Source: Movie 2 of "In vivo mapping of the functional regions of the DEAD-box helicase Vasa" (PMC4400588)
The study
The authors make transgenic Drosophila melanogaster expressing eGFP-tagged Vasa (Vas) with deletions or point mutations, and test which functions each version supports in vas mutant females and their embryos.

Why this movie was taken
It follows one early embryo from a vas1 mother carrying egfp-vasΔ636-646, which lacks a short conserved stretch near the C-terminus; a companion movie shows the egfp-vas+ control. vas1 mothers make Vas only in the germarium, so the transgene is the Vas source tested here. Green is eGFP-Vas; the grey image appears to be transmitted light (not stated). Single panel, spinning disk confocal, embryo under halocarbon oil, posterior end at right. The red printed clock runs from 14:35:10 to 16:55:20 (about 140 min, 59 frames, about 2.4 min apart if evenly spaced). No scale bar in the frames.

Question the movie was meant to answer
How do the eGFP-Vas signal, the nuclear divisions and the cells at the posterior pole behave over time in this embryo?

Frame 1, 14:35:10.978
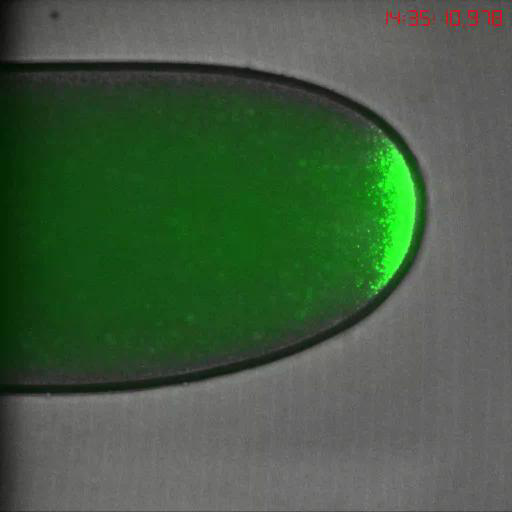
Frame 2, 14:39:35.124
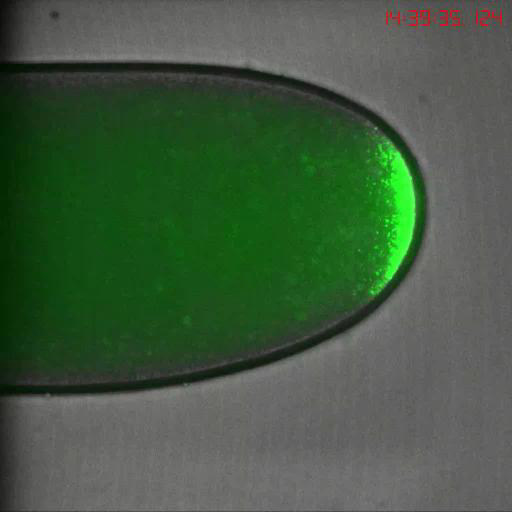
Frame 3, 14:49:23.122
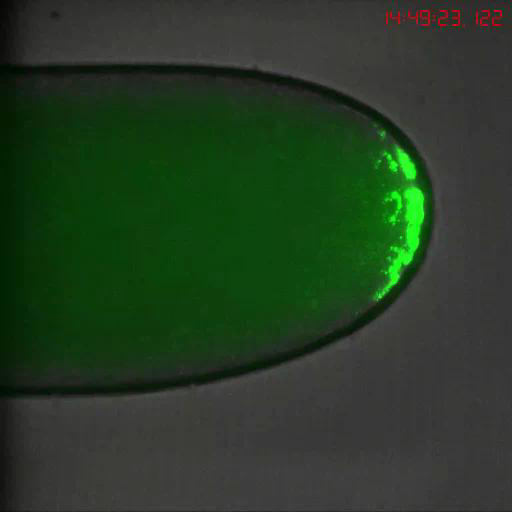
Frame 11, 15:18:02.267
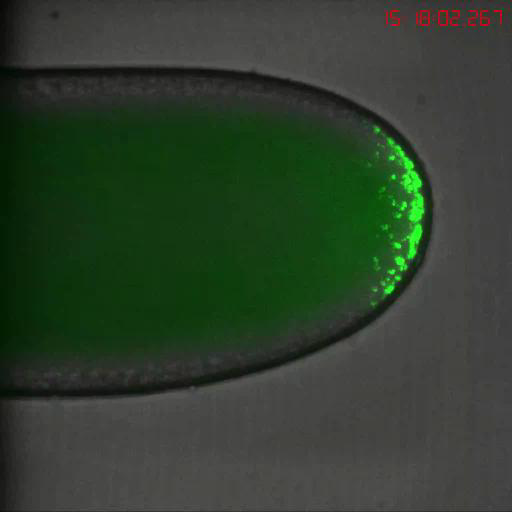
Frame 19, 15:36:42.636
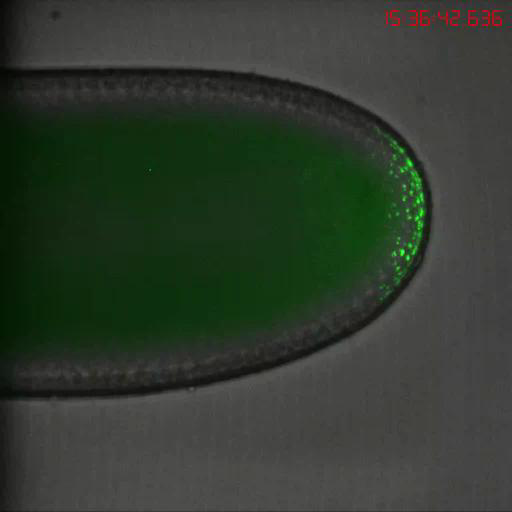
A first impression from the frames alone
Buds appear to form and then collapse back, so the block may lie in pinching off rather than in starting a bud. Seen: the crescent splits (frame 3), rounds into discrete bodies with a lobed outer edge (frame 4), stays clumped to frame 7, and is a thin cortical band by frame 9, with no stable round-cell cap afterwards. Known: wild-type buds constrict at their necks and become pole cells around cycle 10. Inference: mutant germ plasm supports nuclear arrival and bud growth, but the necks do not close before mitosis pulls the buds back. The 636-646 stretch may therefore be needed for output to the constriction machinery (for example gcl translation or function), separately from Vasa localization. Membranes are not resolved, so the bodies could be germ plasm gathered around asters under a flat surface.

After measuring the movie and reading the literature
Mutant fly germ-cell buds start, then sink back
In the one filmed fly embryo whose Vasa protein lacks a short tail segment, bud-like bodies appear at the rear end, flatten and break into fading specks instead of becoming germ cells, which the authors already reported; the film cannot show whether the buds fail at the pinching-off step.

Fly germ cells form when nuclei reach germ plasm at the rear of the egg, push up buds, and those buds are pinched off early. The film shows one embryo whose Vasa lacks residues 636-646, and one control embryo was available.

What cannot be tested comes first. No membrane, myosin or nuclear marker was imaged, so neck closure, true bud height and a link to mitosis are all outside what this film can decide.

What is seen, in 1 of 1 mutant embryo, is a smooth crescent that splits and rounds into bud-like bodies by frames 4-5 and then flattens at frame 6. The flattening holds at 4 of 4 thresholds (2.40 and 2.67 px to 1.00 px at threshold 80). Contrary to the first reader, it is not a single collapse by frame 9: lobes return at frames 7-8 at 3 of 4 thresholds, smoothing at frame 9 holds at only 1 of 4, and a second flattening at frame 13 holds at 4 of 4. In between, the bodies become smaller and more numerous. No round cells are seen at the pole later.

Some measurements go against reading this as a mutant mark. The control edge also rises and falls (3.65 to 0.93 px), its layer also thins for a time, and its green also fades to nothing by frame 42 before foci reappear at frames 48-50. What separates the two embryos is outcome: the control keeps clustered bodies and round outlines, and its Vasa foci move inwards at gastrulation.

The paper already reports that pole buds begin to form but regress, shows this movie in Fig. 7B, and blames diffuse Vasa. Fig. 4D shows the wider crescent in oocytes, in line with the wider arc here. Fig. S4 cuts both ways: with higher expression about 60% of embryos make some pole cells, yet numbers stay below a line with similar expression.

Failure at pinching off is plausible by resemblance. Embryos lacking gcl make buds whose furrows do not close in time and then lose their germ plasm (PMC13390627; PMC7843132). But that is a different gene, and Gcl was not examined here. Germ plasm gathering around asters beneath a flat surface also remains possible.

I conclude that abortive budding is present in this one embryo and already published; its cause is untested. A membrane marker and Gcl staining at matched Vasa concentration would decide it.

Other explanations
1. Bud necks fail to close, for example through low Gcl (about 25% as the proximate step; compatible with dilute germ plasm). For: gcl embryos make buds that fail bud-furrow constriction in cycle 10 and then lose germ plasm (PMC13390627); Vasa spreads to neighbouring territory (PMC7843132). The incomplete rescue at matched expression would fit an extra defect. Against a role separate from localization: localization is itself diffuse. Necks, membranes and Gcl were not imaged.
2. No surface buds; germ plasm gathers around asters under a flat surface (about 15%). For: green-free clefts are mostly some 5-10 px deep and the egg lies tight against its envelope. Against: rounded outward-convex bodies in frames 4-5.
3. Cells close and are later lost (under 5%). Against: signal passes into cortical specks, with no round cells seen at the pole in transmitted light, frames 25-52, unlike the control.
4. Imaging artefact. Bleaching or focus can alter thickness, fading and perhaps part of the edge swings, as the control shows; held frames alter timing. They do not readily turn a crescent into separate bodies while the egg apex stays at 430-432 px from frame 3.

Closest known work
PMC4400588 (passages and figures opened): same embryo and same claim that buds start and regress. What is left as new here is only descriptive: flattening is seen more than once and printed clocks of paired frames are stale. PMC13390627 (passages opened): gcl embryos form buds whose bud furrow does not constrict in time, and germ plasm is degraded; same sequence, different gene, with direct evidence. PMC7843132 (passages opened): germ plasm is not retained in gcl buds and spreads along the cortex; different gene. PMC11643641 (passages opened): Caspar loss gives fewer buds and centrosome defects; differs because bud number falls. PMC4542285 (passages opened): Neurl4 loss gives misshapen cells; differs because cells form.

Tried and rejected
Focal-plane alternation for same-clock frames: disfavoured, because transmitted light is held while green changes. Using those pairs as a noise estimate: withdrawn, because they are probably successive times; a block jackknife at four thresholds replaced it. Single collapse by frame 9: rejected. Edge smoothing as a mutant-specific mark: rejected, the control edge also swings. Fading as a mutant-specific mark: rejected as it stands, the control fades too. A regular cell-cycle rhythm: not claimed, with two supported flattenings (frames 6 and 13) and coarse sampling. Bud height and neck width: not measurable.

